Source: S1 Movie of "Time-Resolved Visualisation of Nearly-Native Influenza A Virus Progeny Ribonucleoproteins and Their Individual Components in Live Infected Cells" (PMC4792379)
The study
The authors tag two influenza A virus proteins with different colours in living infected cells, to study their location, mobility and interactions. The proteins are PB2, a subunit of the viral polymerase, and NP, the nucleoprotein that coats the viral RNA segments.

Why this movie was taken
It follows both labels over a long period of infection in the same live cells. Vero cells (monkey kidney line) were transfected with GFP1-10 and NP-mCherry, then infected with the WSN-PB2-GFP11 virus. Green: PB2 made by the virus, which becomes fluorescent when its small GFP11 tag joins the GFP1-10 fragment supplied by the cell. Red: NP-mCherry made from the transfected plasmid, not by the virus. Panels: merge (left), green (middle), red (right). Single optical slices, spinning disk confocal, the two colours taken one after the other. The printed clock is time post-infection, 205 to 803 min over 300 frames (about 2 min apart if evenly spaced). Scale bar 10 µm, according to the caption.

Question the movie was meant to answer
Where in the cell are PB2 and NP-mCherry at different times after infection, and do their distributions match or differ?

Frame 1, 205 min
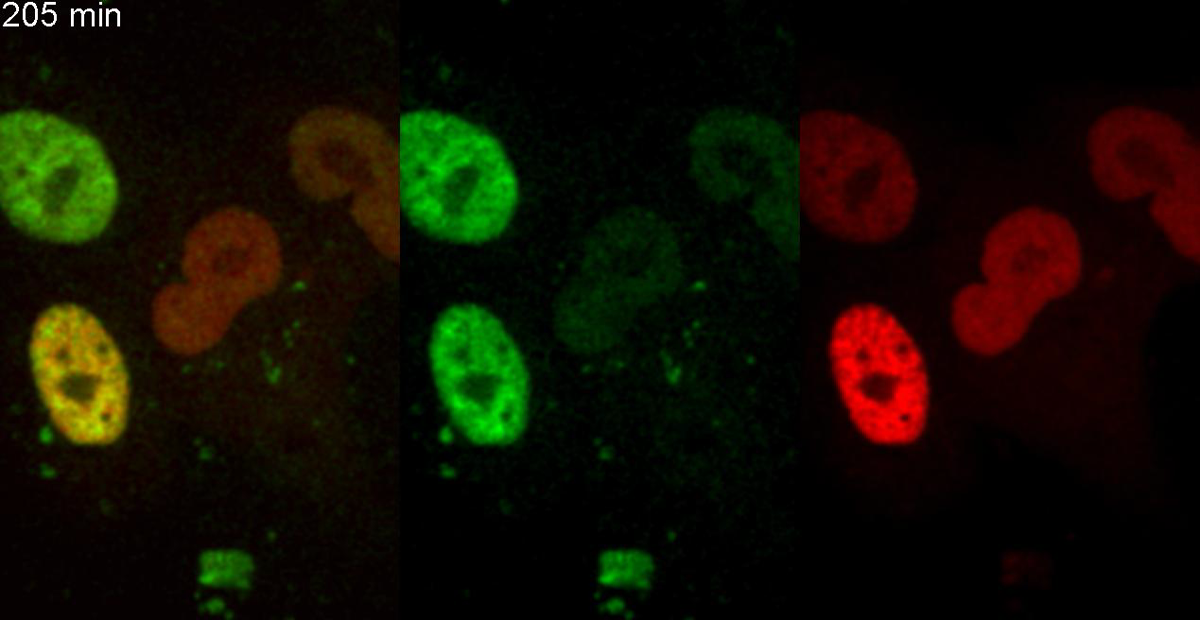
Influenza A is unusual among RNA viruses in copying its genome in the host nucleus. Each of its eight RNA segments is coated with NP and carries one polymerase (PB1, PB2, PA), forming a ribonucleoprotein (vRNP). New PB2 and NP are made in the cytoplasm and imported into the nucleus, where they build progeny vRNPs; from other work, these leave through CRM1 and travel with Rab11 membranes toward the plasma membrane. The movie tests whether the two proteins share that route. PB2 signal reports viral protein synthesis, with some lag for split-GFP assembly, whereas plasmid-made NP-mCherry enters nuclei without infection, so its presence there does not show that a cell is infected.

At 205 min the system is in its nuclear phase. Two cells have already accumulated abundant PB2 in the nucleus, in a mottled nucleoplasm that spares the nucleoli, and NP-mCherry occupies the same compartment. NP level does not track PB2: one of these nuclei is rich in NP-mCherry, the other poor. Two lobed nuclei hold NP-mCherry, more evenly spread, but barely any PB2 signal, so those cells are probably uninfected, lagging, or short of GFP1-10. Scattered cytoplasmic dots in the PB2 channel lack clear NP partners and may be autofluorescence, so export is not evident yet.

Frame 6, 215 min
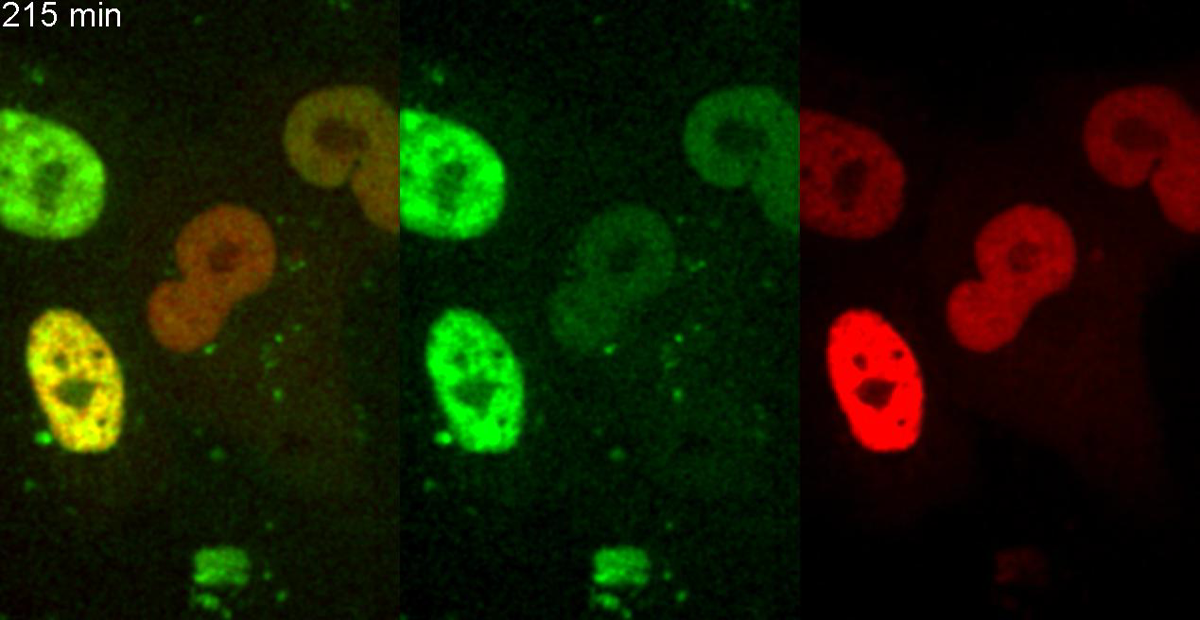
The infection is still in its nuclear phase, with PB2 supply and import outpacing any export. The cells are out of step. In the lobed nucleus at the field edge, PB2 signal climbs by roughly a third between 207 and 215 min while its NP-mCherry stays about level, so this cell was probably lagging rather than uninfected. Its lobed neighbour, about as dim in PB2 at the start, gains only about a tenth. These gains are counted from 207 min because both channels step up together in every nucleus between the first two frames, the PB2 background included, which is an imaging change rather than synthesis.

Most of the brightening of the two PB2-rich nuclei belongs to that step. Both keep PB2 and NP-mCherry in the nucleoplasm and out of the nucleoli, as expected if polymerase and NP are gathering where viral RNA is made, though co-residence does not prove assembly into vRNPs. NP-mCherry in the NP-rich nucleus then holds near display saturation, so it cannot show whether plasmid expression and import continue. The cytoplasmic PB2-channel dots shift position, still without clear NP partners, so they do not demonstrate vRNP export.

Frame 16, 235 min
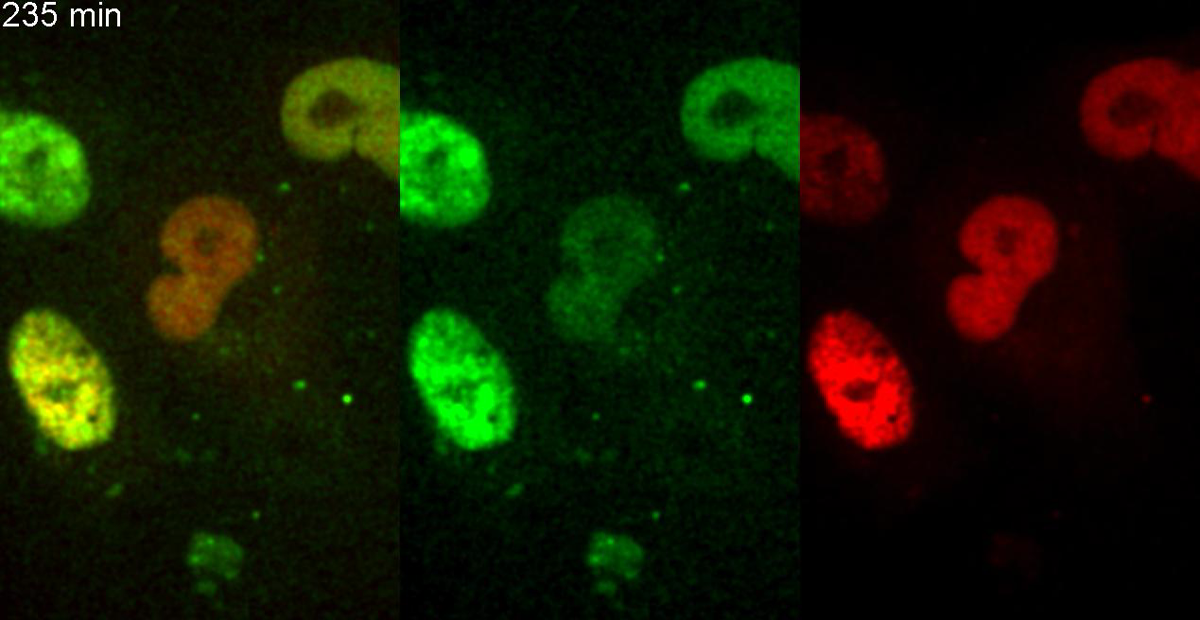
The lagging lobed cell at the field edge is catching up: its nuclear PB2 signal nearly doubles over these 20 minutes while NP-mCherry stays about level. With no matching rise in background, this supports continuing viral PB2 synthesis and import. PB2 there is still smooth and outside the nucleolus, whereas the PB2-rich nuclei are mottled; perhaps patchiness develops as viral RNA and RNPs accumulate. Its lobed neighbour gains PB2 too, by about a third, again with level NP and no rise in background, so it is probably also infected but further behind.

In the NP-rich nucleus, NP-mCherry turns granular and the nucleolar gaps shrink, but this look appears, vanishes and returns within minutes, alongside dimming of NP in the other PB2-rich nucleus. That fits a focus shift exposing texture hidden by saturation, rather than NP reorganising or leaving.

One bright cytoplasmic PB2-channel dot now has a faint NP-mCherry counterpart, unlike the earlier dots. It could carry both proteins or be broadly autofluorescent, so a single dot does not establish vRNP export.

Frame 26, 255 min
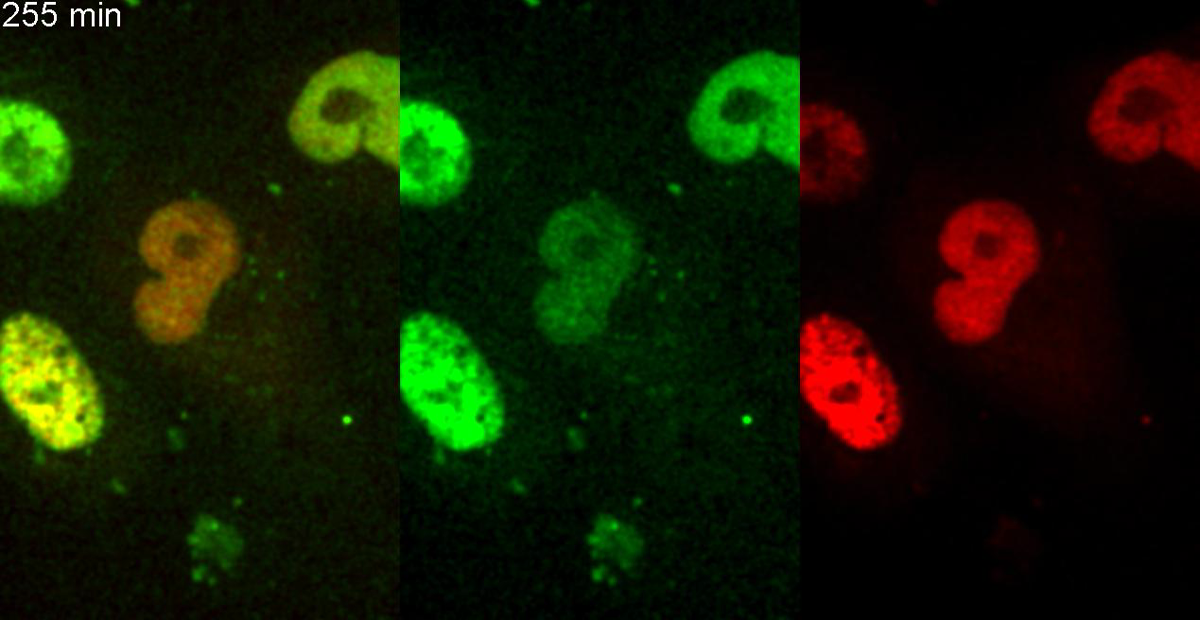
The central lobed nucleus keeps gaining PB2. Its signal climbs by about another third over these 20 minutes and shifts its merged balance toward PB2, while NP-mCherry rises only slightly and the surrounding background does not brighten to match. This steady climb confirms that the cell is infected and simply further behind. Differences in virus entry time, in viral dose or in GFP1-10 supply could each explain the lag. Its PB2 is smooth and spares the nucleolus, as in the lobed cell at the field edge, which also continues to gain.

In the NP-rich nucleus, small gaps in the mottled nucleoplasm recur in both channels, so PB2 and NP-mCherry appear excluded from some of the same sites, possibly small nucleoli or dense chromatin. Brightness there fluctuates too much to show net accumulation.

The dual-channel cytoplasmic dot persists as a single compact spot, drifting slowly. A lone, long-lived dot looks more like a stable aggregate or autofluorescent body than a stream of exported vRNPs, so both proteins remain essentially nuclear.

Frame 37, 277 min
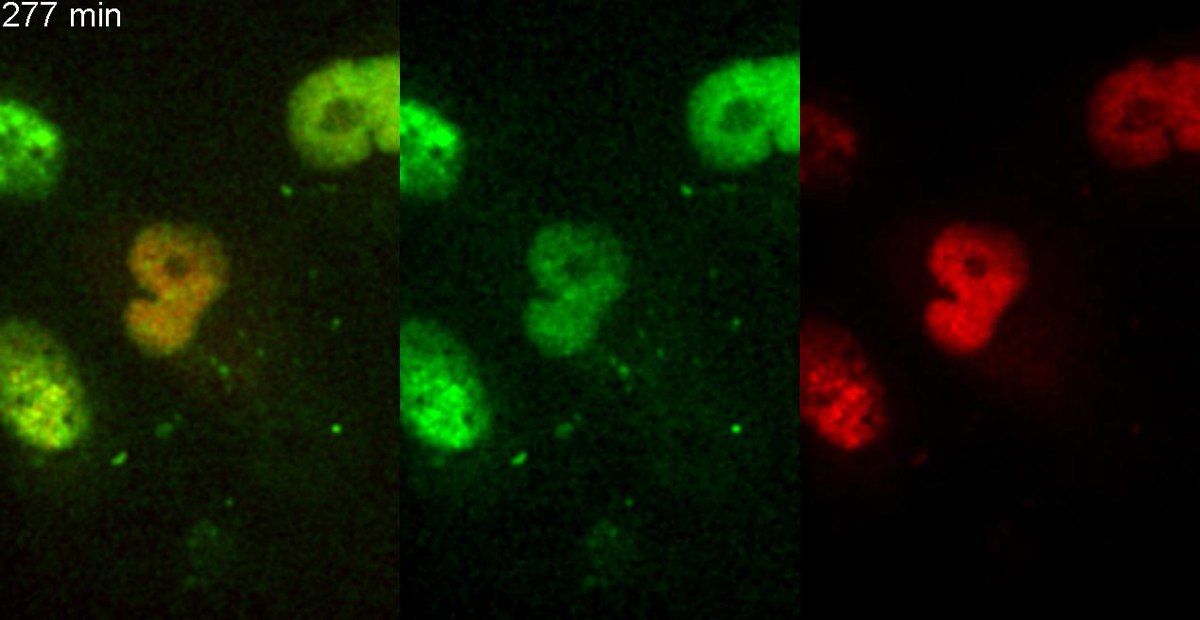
Both lagging lobed cells keep adding PB2 to their nuclei, so viral protein synthesis and import still dominate. The central nucleus gains PB2 relative to NP-mCherry and its merged balance shifts further toward PB2. The one at the field edge shifts the same way, its NP-mCherry dimming while PB2 holds or rises. In both, PB2 stays smooth and outside the nucleolus.

The two PB2-rich nuclei do not show the start of export. They dim in both channels, unevenly across each nucleus and with ups and downs, while the surrounding cytoplasm does not brighten. The unrelated cluster of granules fades too, so a drifting or tilting focal plane explains this better than PB2 and NP leaving together.

More cytoplasmic PB2-channel bodies now have faint NP-mCherry counterparts, including an elongated one below the NP-rich nucleus. This weakens my view that a dual-channel dot is a lone oddity. These sparse bodies could hold both proteins, but broad autofluorescence would look the same, so vRNP export remains unproven.

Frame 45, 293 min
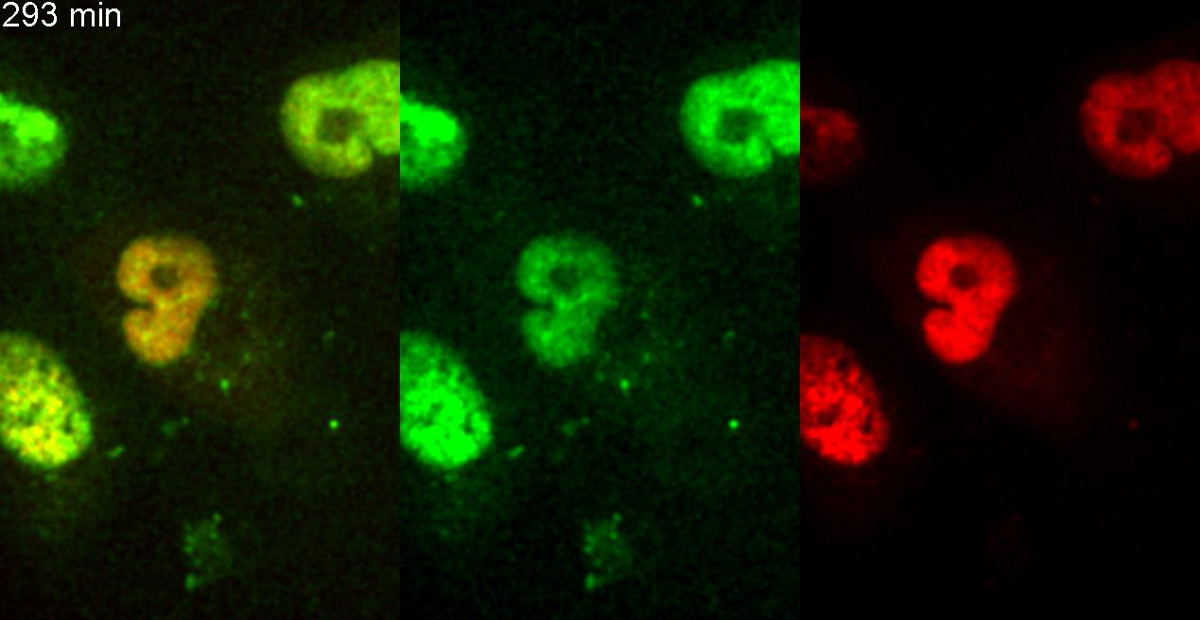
Both proteins remain chiefly nuclear. The central lobed nucleus brightens by about a third in PB2, but NP-mCherry rises by nearly as much, most of it in a step before 289 min as the NP-rich nucleus and the unrelated granule cluster also sharpen. Better focus therefore explains much of this gain, with continued PB2 accumulation likely underneath it. The NP-rich nucleus regains PB2 and NP-mCherry signal within about two minutes and then fluctuates, which supports the earlier view that its dimming came from focal drift rather than export. Its NP-mCherry network keeps the same kind of small gaps.

Beside the central nucleus, fine PB2-channel puncta become easier to see in the cytoplasm. NP-mCherry there is only a faint, diffuse haze, probably protein not yet imported or not retained in the nucleus. Exported vRNPs would be expected to carry NP, but scarce tagged NP could escape detection, and autofluorescent vesicles coming into focus would look similar. Export therefore remains unproven.

The elongated body below the NP-rich nucleus has largely lost its NP-mCherry counterpart, weakening my earlier suggestion that it holds both proteins.

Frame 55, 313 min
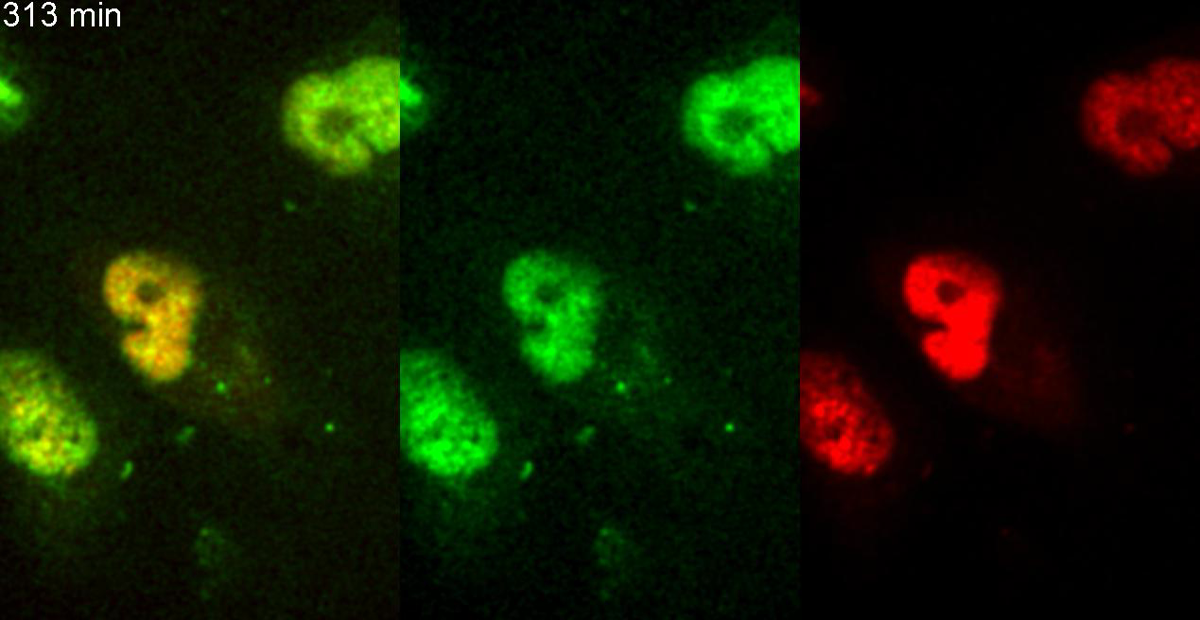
The central lobed nucleus is still loading with PB2: its signal climbs gradually over these 20 minutes while the background around it stays level or darkens, so synthesis and import continue. NP-mCherry stays high there, close to display saturation.

PB2 is no longer smooth in either lagging nucleus. Uneven brighter patches appear in both, and NP-mCherry at the field edge turns granular too, while nucleoli remain dim. This fits my suggestion that mottling develops as infection advances, perhaps as polymerase and NP gather on viral RNA or chromatin is rearranged, although a different optical slice could also reveal texture.

The NP-rich nucleus fluctuates and ends dimmer in both channels without a matching cytoplasmic gain, so this is not evidence of export. The NP-poor, PB2-rich nucleus is moving out of view.

Beside the central nucleus, PB2-channel puncta persist within the faint NP-mCherry haze. This juxtanuclear region is where Rab11 membranes often gather in other cells, but no clear NP puncta match them yet.

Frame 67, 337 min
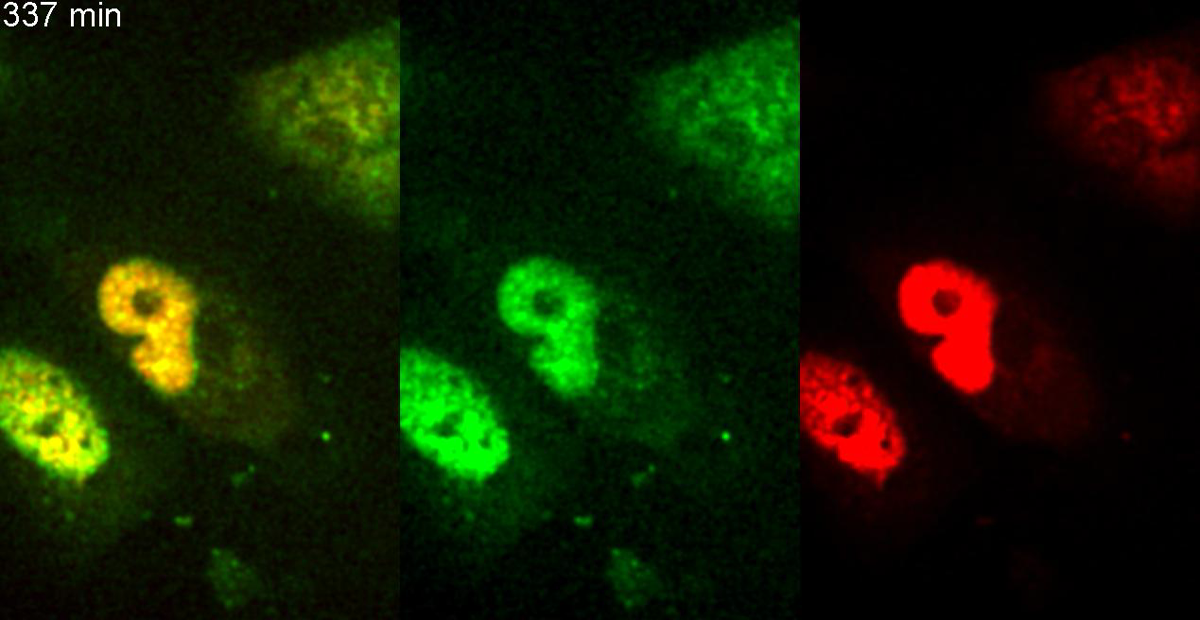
The lobed cell at the field edge abruptly loses nuclear confinement of both proteins. Its nucleus brightens in PB2 and keeps a crisp edge and nucleolus until 329 min. By 333 min PB2 and NP-mCherry have spilled well beyond the old nuclear outline, and by 337 min they fill a broad, tapered cell area at lower intensity. Focus drift cannot explain this, since the neighbouring nuclei stay sharp.

A release of both proteins within about four minutes suggests that the nuclear barrier failed, rather than regulated CRM1 export of vRNPs, which should be more gradual. Mitotic envelope breakdown, rupture or early cell death could each do this. The nucleolar gap remains faintly visible and the cell has not rounded, so ordinary mitosis is not clearly supported. Leftover clumps in both channels may be protein bound to chromatin, where vRNPs awaiting export are known to be tethered tightly (PMC3164630).

The central and NP-rich nuclei still hold both proteins. The central cell's cytoplasmic PB2 puncta persist, most of them without clear NP partners, although about a third lie on faint NP peaks, more than chance would give.

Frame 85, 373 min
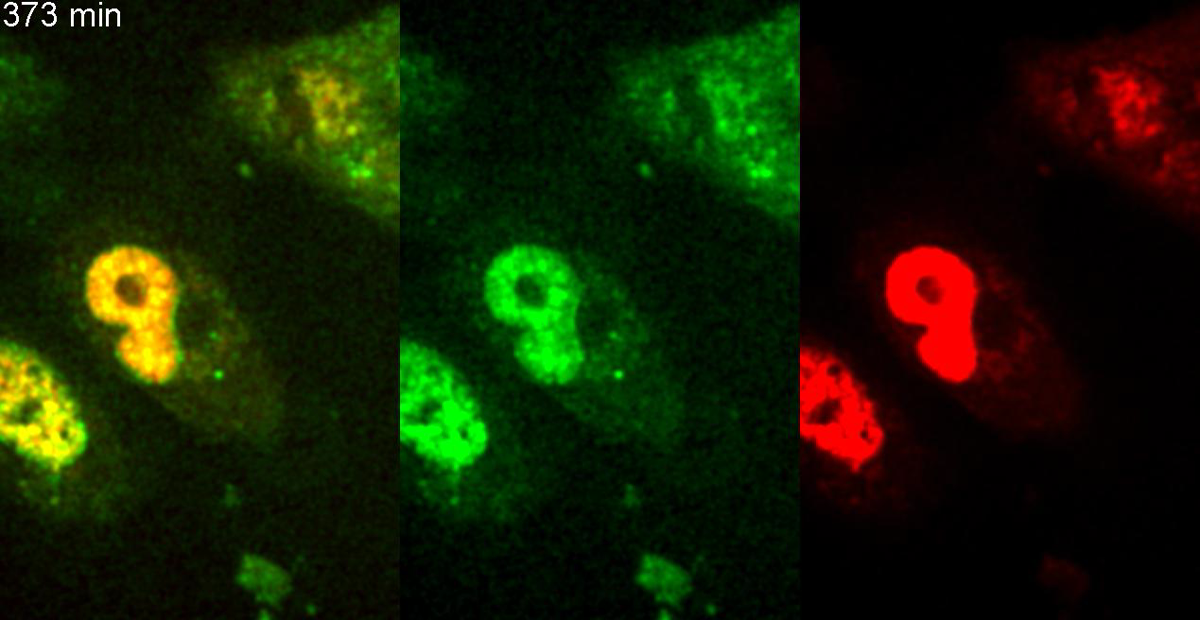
The edge cell has not burst or rounded up after losing nuclear confinement. It stays spread and keeps both proteins inside its outline for 36 minutes, which argues against lysis and ordinary mitosis, while nuclear rupture or early apoptosis remain possible. The released protein also stops looking uniform. From about 350 min NP-mCherry gathers into a clumped central mass beside a dim gap, and by 367 to 373 min this mass is brighter and more compact. PB2 is enriched in the same mass, but it also forms bright puncta elsewhere with only weak NP. The mass may be condensing chromatin that holds tethered vRNPs, or an aggregate.

The central and NP-rich nuclei still retain most PB2 and NP-mCherry. Beside the central nucleus, PB2 puncta come and go and become more numerous, and the NP haze gains faint texture. A quarter to a half of these puncta coincide with faint NP peaks, well above chance, though the brightest do not. Speckled PB2 haze also becomes clearer around the NP-rich nucleus, with very faint NP. This could be the start of export along Rab11 membranes, but the debris-like granule cluster sharpens too, so focus probably contributes.

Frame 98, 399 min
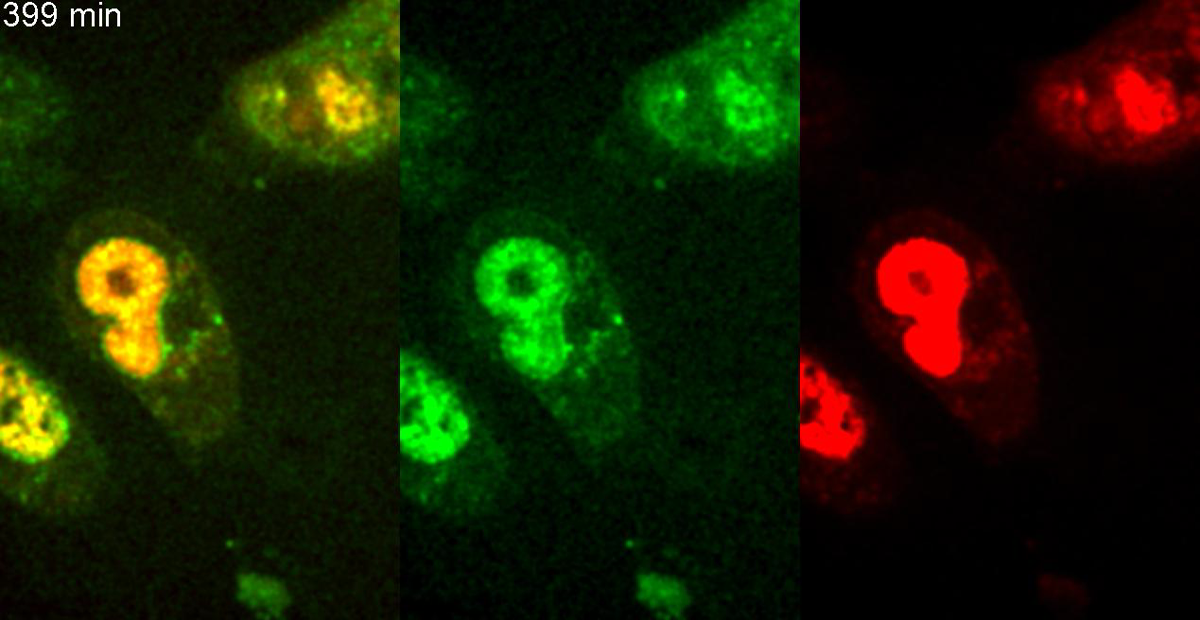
The central cell now shows the best evidence so far that PB2 and NP are reaching the cytoplasm. PB2 puncta come and go, then multiply in the hollow beside the nucleus by 395 to 399 min. NP-mCherry there gathers from a haze into patchy texture around a darker zone. The debris-like granule cluster does not brighten to match, so focus alone is a weaker explanation than before. This fits early vRNP export onto juxtanuclear Rab11 membranes; in other cells, progeny vRNPs first concentrate near the microtubule-organising centre on such membranes (PMC3120830). About half of the PB2 puncta now coincide with local NP peaks, several times chance, but the brightest still lack equally bright NP. Tagged NP may be under-represented in them, or they may hold PB2 without vRNPs. Most of both proteins stays nuclear, and saturated NP-mCherry would hide a modest loss.

The edge cell, spread until now, draws in its tapered end and becomes more rounded by 399 min. Its NP-mCherry mass triples in bright area, with matching PB2, while an adjacent round body holds moderate NP but little PB2. Contraction with clumping fits a dying cell, though a recovering nucleus that re-imports NP remains possible.

